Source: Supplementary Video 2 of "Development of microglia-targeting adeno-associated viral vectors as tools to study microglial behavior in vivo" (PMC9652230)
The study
The authors build adeno-associated viral (AAV) vectors meant to express genes in microglia, the resident immune cells of the brain, using an Iba1 promoter plus target sites for two microRNAs (miR-9 and miR-129-2-3p) intended to block expression in other cell types. They inject the vectors into mouse brain.

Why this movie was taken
It is part of the live imaging of GFP-expressing cells, here with no stimulus added. The vector carrying GFP was injected into mouse cerebellum, and 7-12 days later acute slices were imaged in the granule cell layer by spinning-disk confocal microscopy (40x water-immersion objective). Single greyscale panel, 512 x 512 pixels: bright signal is GFP filling the labelled cells. The cyan rectangle marks the area enlarged in a figure of the paper (Fig. 6a, lower panel). GFP images were taken every 2-6 s (exact interval for this movie not given); playback is 40 times real time. No clock or scale bar is visible in the frames supplied.

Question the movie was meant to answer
What, if anything, do the shapes and positions of the labelled cells and their processes do over time in an unstimulated slice?

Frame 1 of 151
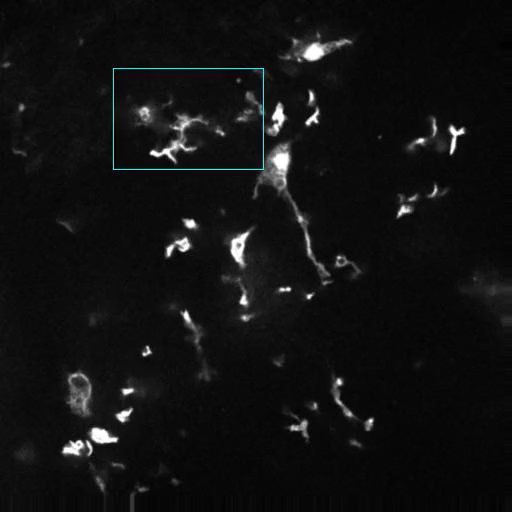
Microglia, the brain's resident immune cells, are sitting here among the densely packed, unlabelled granule neurons of a cerebellar slice. In intact brain, a microglial soma normally stays nearly still while its fine processes extend and retract, remodelling actin to sample nearby synapses, cells and debris. Purines such as ATP released by injured cells bias that movement through P2Y12 receptors. Here nothing is added, so the movie asks what baseline motility remains, although slicing is itself an injury.

The Iba1 promoter and microRNA target sites should confine GFP to microglia, and the branched shapes fit that, though shape alone does not prove identity. GFP fills the cells strongly enough to reveal thin processes. Several cells are ramified: the boxed region holds a branching arbor, and a neighbouring cell sends a long, slender process from its bright soma to a small, splayed tip. The scattered short pieces are probably parts of arbors crossing the thin optical section, rather than broken cells. Some cells and process ends enclose round, GFP-free spaces, which could be vacuoles, phagosomes or membrane cupped around neighbouring structures. These cells may therefore be partly reactive, but one frame cannot show whether any process is moving.

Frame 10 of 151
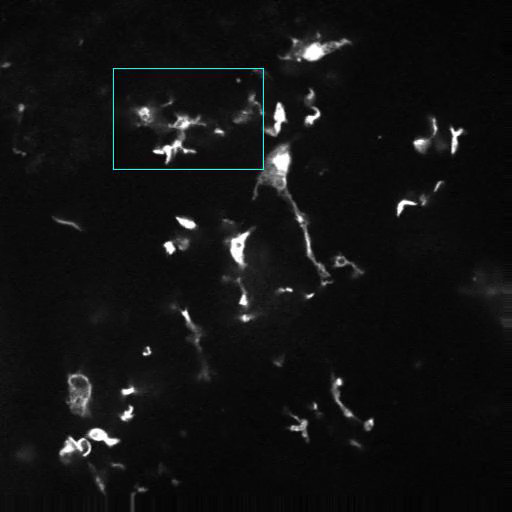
Without any added stimulus, the labelled cells are already remodelling their processes while their bodies stay put. Nine frames probably span under a minute, fast enough to suggest local actin assembly and disassembly rather than growth by new synthesis. In the boxed arbor, the upper branch reaching toward its neighbour shortens and the lower branch tips change shape. Beyond the large central cell, a cluster of short pieces resolves into a smooth hook. To the left of the triangular cell, an arched process dims and leaves a compact piece, while the one beside it elongates.

The somata and the long slender process barely move, so slice drift or a focus change cannot explain these local changes. Processes entering or leaving the thin optical section could still mimic some extension or retraction. The motility supports reading many of the scattered pieces as living arbor, not debris. Round GFP-free spaces persist in the quieter cells, while one opens in a bright body at the lower left, possibly a vacuole or a membrane fold.

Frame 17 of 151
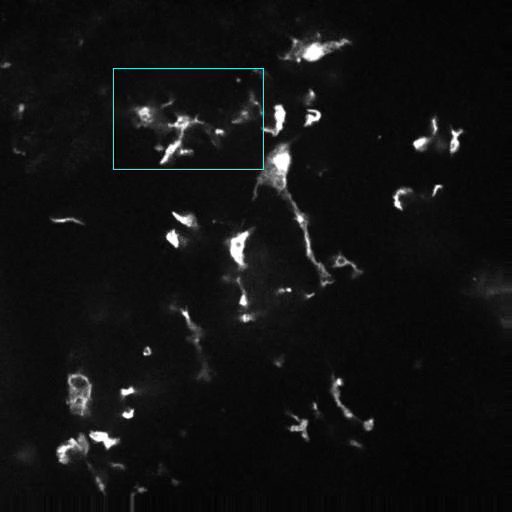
The microglia keep surveying: tips reshape in different directions, with no shared target, which argues against a strong local injury signal drawing them in. In the boxed arbor, the splayed lower tips give way to one longer oblique process, while the upper branch regains a faint extension toward the neighbouring fragment. Its earlier shortening therefore looks like part of an extend-and-retract cycle. Local actin turnover and membrane redistribution probably drive this.

On the far right, a bent process curls progressively into an arc, and the hook beyond the large central cell tightens as its upper part fades. Both may be bending around unlabelled granule cells, though the curves could also be broad, folded tips seen in cross-section.

At the lower left, the round space in the bright body closes within seven frames, favouring a transient membrane fold or cup over a stable vacuole. The central somata, the long process and the large ringed profile hardly change, so motility remains uneven across the labelled arbors.

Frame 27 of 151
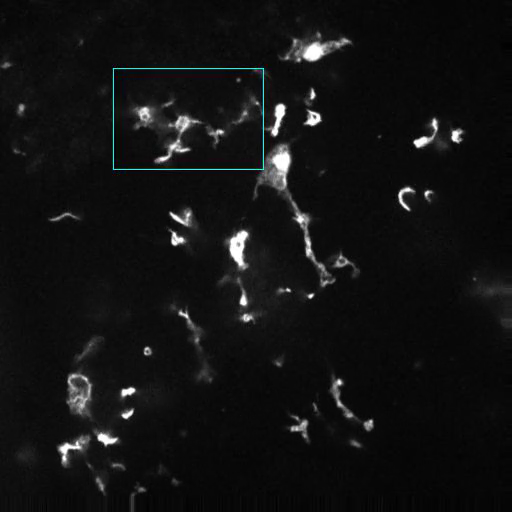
The microglia keep resculpting their process ends around fixed cell bodies, and much of this is now curling and cupping. On the far right, the arc smooths into a thin crescent while its small neighbour bends from an angular hook into a curl. Beyond the large central cell, the open hook closes into a ring. Actin-rich tips are probably wrapping around unlabelled granule cells or other structures, but nothing is visibly engulfed.

In the boxed arbor, the straight lower process thins and bends outward at its end, as the small fragment to its right branches and nearly meets the faint arm above it. Farther right, a slender bridge now joins two formerly separate pieces, supporting the view that many fragments are connected arbor crossing the optical section. The triangular cell withdraws its pointed upper corner and rounds off, so cell margins remodel as well as distant tips.

Above the large ringed profile, a broad, faint process comes up from about frame 18 and brightens most between frames 22 and 26. It appears along its length with no tip seen advancing, which fits a process moving into focus better than rapid protrusion. The long process keeps its course, so remodelling stays local, without a common target.

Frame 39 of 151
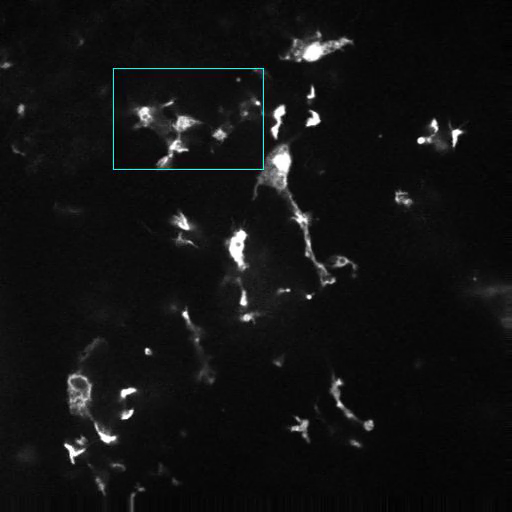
The microglia now open and abandon cups as readily as they form them, so the curling looks exploratory. On the far right, the crescent draws into a small, nearly closed ring by about frame 33, then crumples into a ragged piece while its small neighbour disappears. A grip on a granule cell body should have kept its diameter, so this weakens my earlier wrapping idea, though movement through the optical section could contribute. Other GFP-free spaces shrink or open too, fitting transient membrane folds.

A second kind of probe appears: from about frame 31 the triangular cell, now rounded at the top, sprouts several hair-thin protrusions, probably filopodia. Left of centre, a compact tip spreads into a thin, pointed process, while at the lower left a bright piece extends a fine strand that reaches the edge of the large ringed profile by about frame 36. In the boxed arbor, the lower process shortens, the upper arm broadens into a pointed sheet, and the neighbouring fragment rounds up as its link to the faint arm breaks into spots. Actin protrusion and contraction are probably balanced locally within each process, because the somata and long process still hold their positions.

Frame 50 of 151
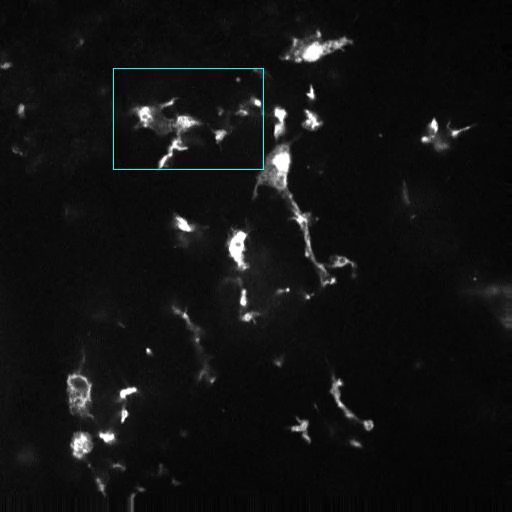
The microglia switch quickly between compact, spread and thread-like tips. At the lower left, an angular, branched tip becomes a rounded, lacy ball within about two frames, evens out by frame 45, then persists. Its mottled interior suggests a ruffled or vacuolated swelling, or a membrane sheet over a round neighbour. It could be an early phagocytic structure, but no cargo is visible, and a rounded part entering focus could contribute.

Beside it, the bright piece gives up the strand toward the large ringed profile by about frame 45, while the broad process above that profile narrows to a filament. On the far right, the ragged former ring dwindles to a faint strand, as the nearby cluster sends out a slender process late in the interval.

In the boxed arbor, a fragment opens into a small ring and closes again, while the lower process becomes thinner and sharper. These reversals support transient exploratory folding, probably by local actin turnover, with the somata still anchored.

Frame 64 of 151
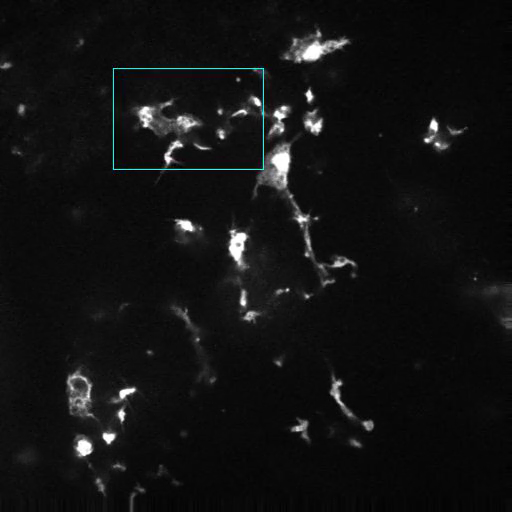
The microglia work at two scales: thicker branches pull back or reshape while hair-thin protrusions probe beyond them. In the boxed arbor, the lower branch loses its blunt outer end and kinks, then a much finer filament reaches past its former tip by frame 64. The triangular cell likewise keeps renewing the fine protrusions on its upper margin. Such threads are probably filopodia: in other work, blocking actin polymerization stops microglial filopodia from extending or retracting (PMC7982483).

Between the two bright knots of the boxed arbor, a faint film brightens steadily into a broad sheet that joins them. Its gradual rise fits lamellar spreading, though a sheet tilting into the optical section would look similar. Beside the lower branch, a faint patch at about frame 57 sharpens into a crescent within a few frames, with the same two explanations.

At the lower left, the lacy ball condenses into a compact, bright body by about frame 59. Losing its GFP-free spaces favours collapsing ruffles or vacuoles over a phagosome holding cargo, although a focal shift could contribute. The filament above the large ringed profile withdraws, and the faint far-right strand disappears. The somata and long process stay anchored, and the protrusions still share no target.

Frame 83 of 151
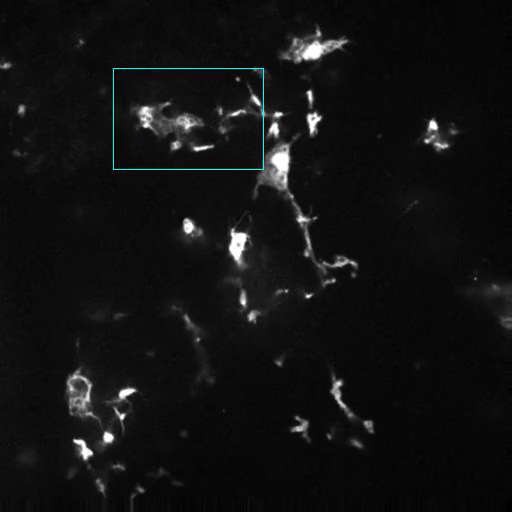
The microglia end one probe while starting others, so surveillance is redistributed within arbors rather than stopped. In the boxed arbor, the filopodium-like filament shortens and the branch tip splays by frame 67, then the branch collapses to a small stub between about frames 73 and 78 and stays there. Such complete withdrawal probably reflects actin disassembly with membrane pulled back toward the arbor, although tilting out of focus could contribute. Beside it, the crescent straightens into a rod. On the right side of the box, a thin process extends upward and a faint bridge again links the arm to the pieces outside, showing that these connections come and go.

The compact bright cell below the long-process soma, the triangular cell of earlier notes, reduces its crown of fine protrusions to a few longer ones. From about frame 70 two of them lengthen and lean together, and by about frame 80 their tips meet to outline a narrow loop. The large central cell's faint upper process also thickens toward the neighbouring ring-like piece, so a stationary soma still remodels its edge.

At the lower left, the compact body unfolds into a lobed, elongated shape, further weakening the phagosome idea. The large ringed profile's descending process reaches the compact piece below it by about frame 69, which could be contact or one arbor entering the plane. The main somata remain anchored.

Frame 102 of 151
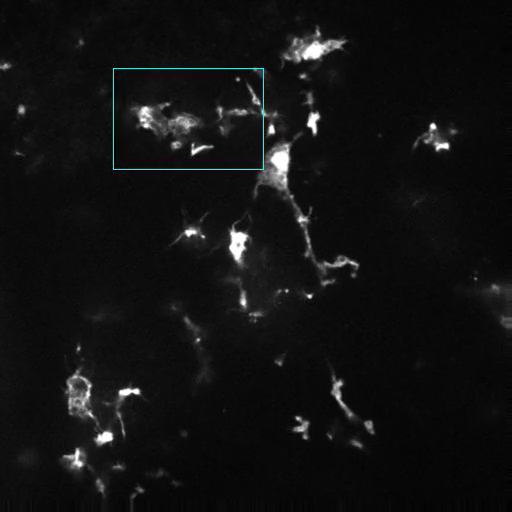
The microglia now convert compact, rounded tips into radiating thin probes and spread sheets. Left of the compact bright cell, a rounded body shrinks and flattens through frame 93, then sends out several hair-thin protrusions from about frame 98, the longest at frame 102. From about frame 92 the compact bright cell also extends a long, faint filament toward the region just below that body. Membrane held in the swelling is probably redeployed over new actin bundles. In other work, raised cAMP gives microglia more filopodia and fewer large processes, whereas ATP acting on P2Y12 abolishes filopodia and favours bulbous tips (PMC7982483). This movie reports neither signal.

At the lower left, the lobed body narrows, then from about frame 96 spreads a faint veil around a bright, cross-shaped ridge, resembling a ruffled lamella. The large ringed profile's descending process stays aligned with the compact piece, which meanwhile puts out a lobe on its far side, away from the process. Their continuing alignment fits a real link, but one plane cannot separate contact from continuity. Two neighbouring pieces align into a hooked process with a straight stalk.

In the boxed arbor, the rod bends into a V, and the far-right cluster extends a thin, curved process. The narrow loop persists, so some probes outlast others. The main somata remain anchored, and the protrusions share no target.

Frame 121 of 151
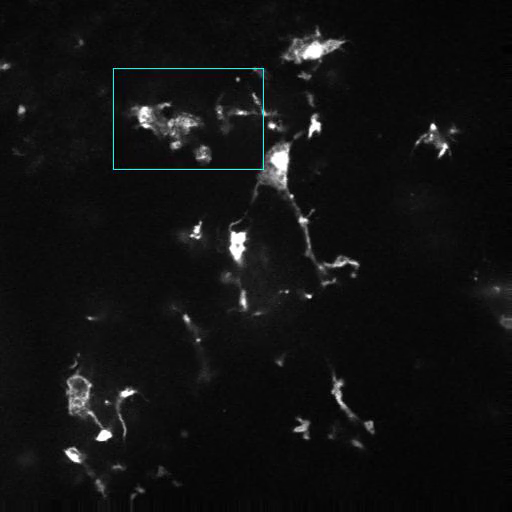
The microglia cycle swellings, sheets and filopodium-like probes back into one another, so these look like interchangeable states of the same tips rather than stages toward engulfment. Left of the compact bright cell, most radiating probes fold back by about frame 104, while one upright probe lasts to about frame 108. The tip then bends into a thin ring around an unlabelled space by frame 112 and reopens by frame 116, leaving a ragged tip with no cargo seen. The compact cell's filament toward it shortens and curls over the same frames, although a strand briefly spans the gap at about frame 112. In the boxed arbor the V-shaped process thickens, then becomes a rounded, mottled swelling by about frame 115. At the lower left, the veil collapses into a bright, flattened body that later shortens around a small GFP-free space. Local actin turnover probably redeploys existing membrane, although tilting through focus could contribute.

The narrow loop loses its closed outline as one arm fades, and by about frame 119 the remaining strand appears to run from the compact bright cell to the descending process of the large central cell. This could be contact between two cells or continuity within one arbor. The ringed profile's descending process also brightens into a continuous strand joining the compact piece, strengthening the case for a real link. The main somata remain anchored.

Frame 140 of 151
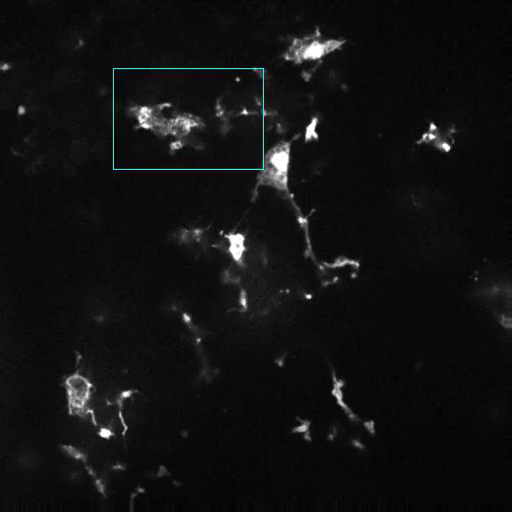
The microglia keep exchanging swollen, spread and thread-like tips, and even recently formed structures prove temporary. In the boxed arbor, the mottled swelling dims in place from about frame 121 and is almost gone by about frame 137. Fading without shrinking toward the arbor fits a tip leaving the optical section at least as well as actin-driven withdrawal.

The strand between the compact bright cell and the large central cell loses its bend by about frame 131, then thins to a faint line. It may be pulled taut or stretched, but a focal shift could contribute. The compact cell meanwhile puts out short side protrusions toward the ragged tip, which itself spreads into a faint, speckled patch. At the lower left, the flattened body closes its GFP-free space and elongates, but it also loses more than half of its brightness from about frame 130, so it may be tilting out of the plane as well as spreading. The far-right cluster draws in its legs.

The ringed profile's descending process kinks, and its junction with the compact piece dims to about half its earlier signal. The link stays traceable, but it is less certain than before. The main somata remain anchored.

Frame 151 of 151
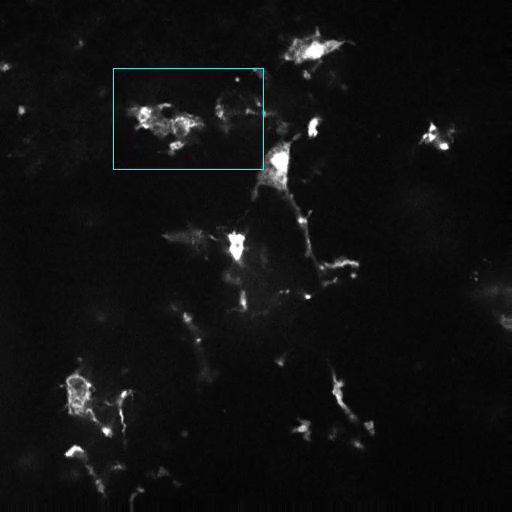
The microglia are still surveying as the movie ends, although less vigorously than at the start. Over eight frames, the labelled outline now exchanges about 13% of its area, against about 19% in the first frames. Most of that drop came before about frame 70, and turnover has stayed roughly level since, so motility settled rather than stopped. Some of the fall reflects very mobile far-right pieces leaving the plane.

At the lower left, the dim, elongated body brightens more than twofold from about frame 146 and bunches into a bent cap. This may be fast local contraction or folding that gathers GFP-filled cytoplasm, but a body that had faded could also be tilting back into focus. The ringed profile's descending process straightens slightly while keeping a bend near its root, and it stays aligned with the shrinking compact piece. Its upward process withdraws to a spot by about frame 144. The speckled patch beside the compact bright cell spreads into a pointed sheet, while the strand toward the large central cell breaks into faint traces, so that link was temporary or has left focus. In the boxed arbor, a fine arched process appears as the straight bridge dims.

Across the movie, the main somata stay anchored while their processes remodel without a shared target, consistent with surveillance, though slicing may have altered its baseline.

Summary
Microglia combine stationary cell bodies with mobile processes, so each cell can sample its surroundings without migrating. Local actin turnover and membrane redistribution probably power this, but GFP shows only cell shape. At 2-6 s per image, the movie spans roughly 5-15 minutes.

Remodelling was under way by frame 10 (about 0.3-0.9 min). By frame 27 (0.9-2.6 min), several tips had curled; the far-right crescent became a nearly closed ring by frame 33, then crumpled by 39. Hair-thin protrusions crowned the compact bright cell from about frame 31. A fine probe extended from the boxed arbor at frame 64 (2.1-6.3 min), but its parent branch had collapsed by about frames 73-78. Radiating probes beside the compact bright cell grew from about frame 98, peaked at 102 (3.4-10.1 min) and were gone by about 110, when the same tip curled into a ring that reopened by 116. Remodelling continued to frame 151 (5-15 min), but more slowly: the labelled area exchanged over eight frames fell from about 19% at first to 12-13% by frames 60-80, then held roughly level. Some changes lasted: a sheet filled the gap between two parts of the boxed arbor by frame 64 and remained at the end. Movement through the thin optical section may explain some appearances and losses.

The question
Without added stimulus, the labelled processes extend, retract, curl, spread and swell, while the main cell bodies hold their positions. Frames 1 and 151 show the fixed somata. Frames 27-39 show curling and its reversal, 64-83 a probe and its branch withdrawing, and 98-116 short-lived fine protrusions giving way to a transient ring. Processes share no obvious target.

The movie clearly answers whether shape changes occur. It only partly answers how far processes move, because a single plane confuses tilting with growth, and time and distance are uncalibrated. It cannot establish cell identity, or show that this activity matches intact brain: in other acute slices, cutting alone makes microglia retract processes and shift their cell bodies over hours (PMC11208608).

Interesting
1. The boxed arbor gains a lasting sheet. Its parts are separate at frame 1, a faint film spans them by about 17-27, signal in the gap is roughly double its starting level by 64, and it brightens again to 130. This could be lamellar spreading, perhaps an early response to slicing, or a sheet tilting into the plane. The change is clear; its cause is uncertain. Volumetric imaging with an actin reporter, at different times after slicing, would test it.

2. The long process keeps a stable shaft, yet a neighbouring ringed fragment appears connected near its lower end by about frame 56 and straightens by 151. This could be a branch of the same cell entering focus or contact with another. I am fairly sure of the lasting alignment, but not of continuity. Fast z-stacks and photoactivating GFP in one cell would distinguish them.

3. Tips form rings and cups, then open or collapse without visible cargo (frames 27-39 and 110-116), and the same tips can switch between bulbs and filopodium-like threads. In other work, raised cAMP favours microglial filopodia while ATP acting on P2Y12 favours bulbous tips (PMC7982483), so local signals might drive the switching, but nothing here reports them. They may be exploratory folds rather than phagosomes. I am moderately confident; labelling granule cells, membrane and lysosomes, then perturbing Arp2/3 or P2Y12, would test this.

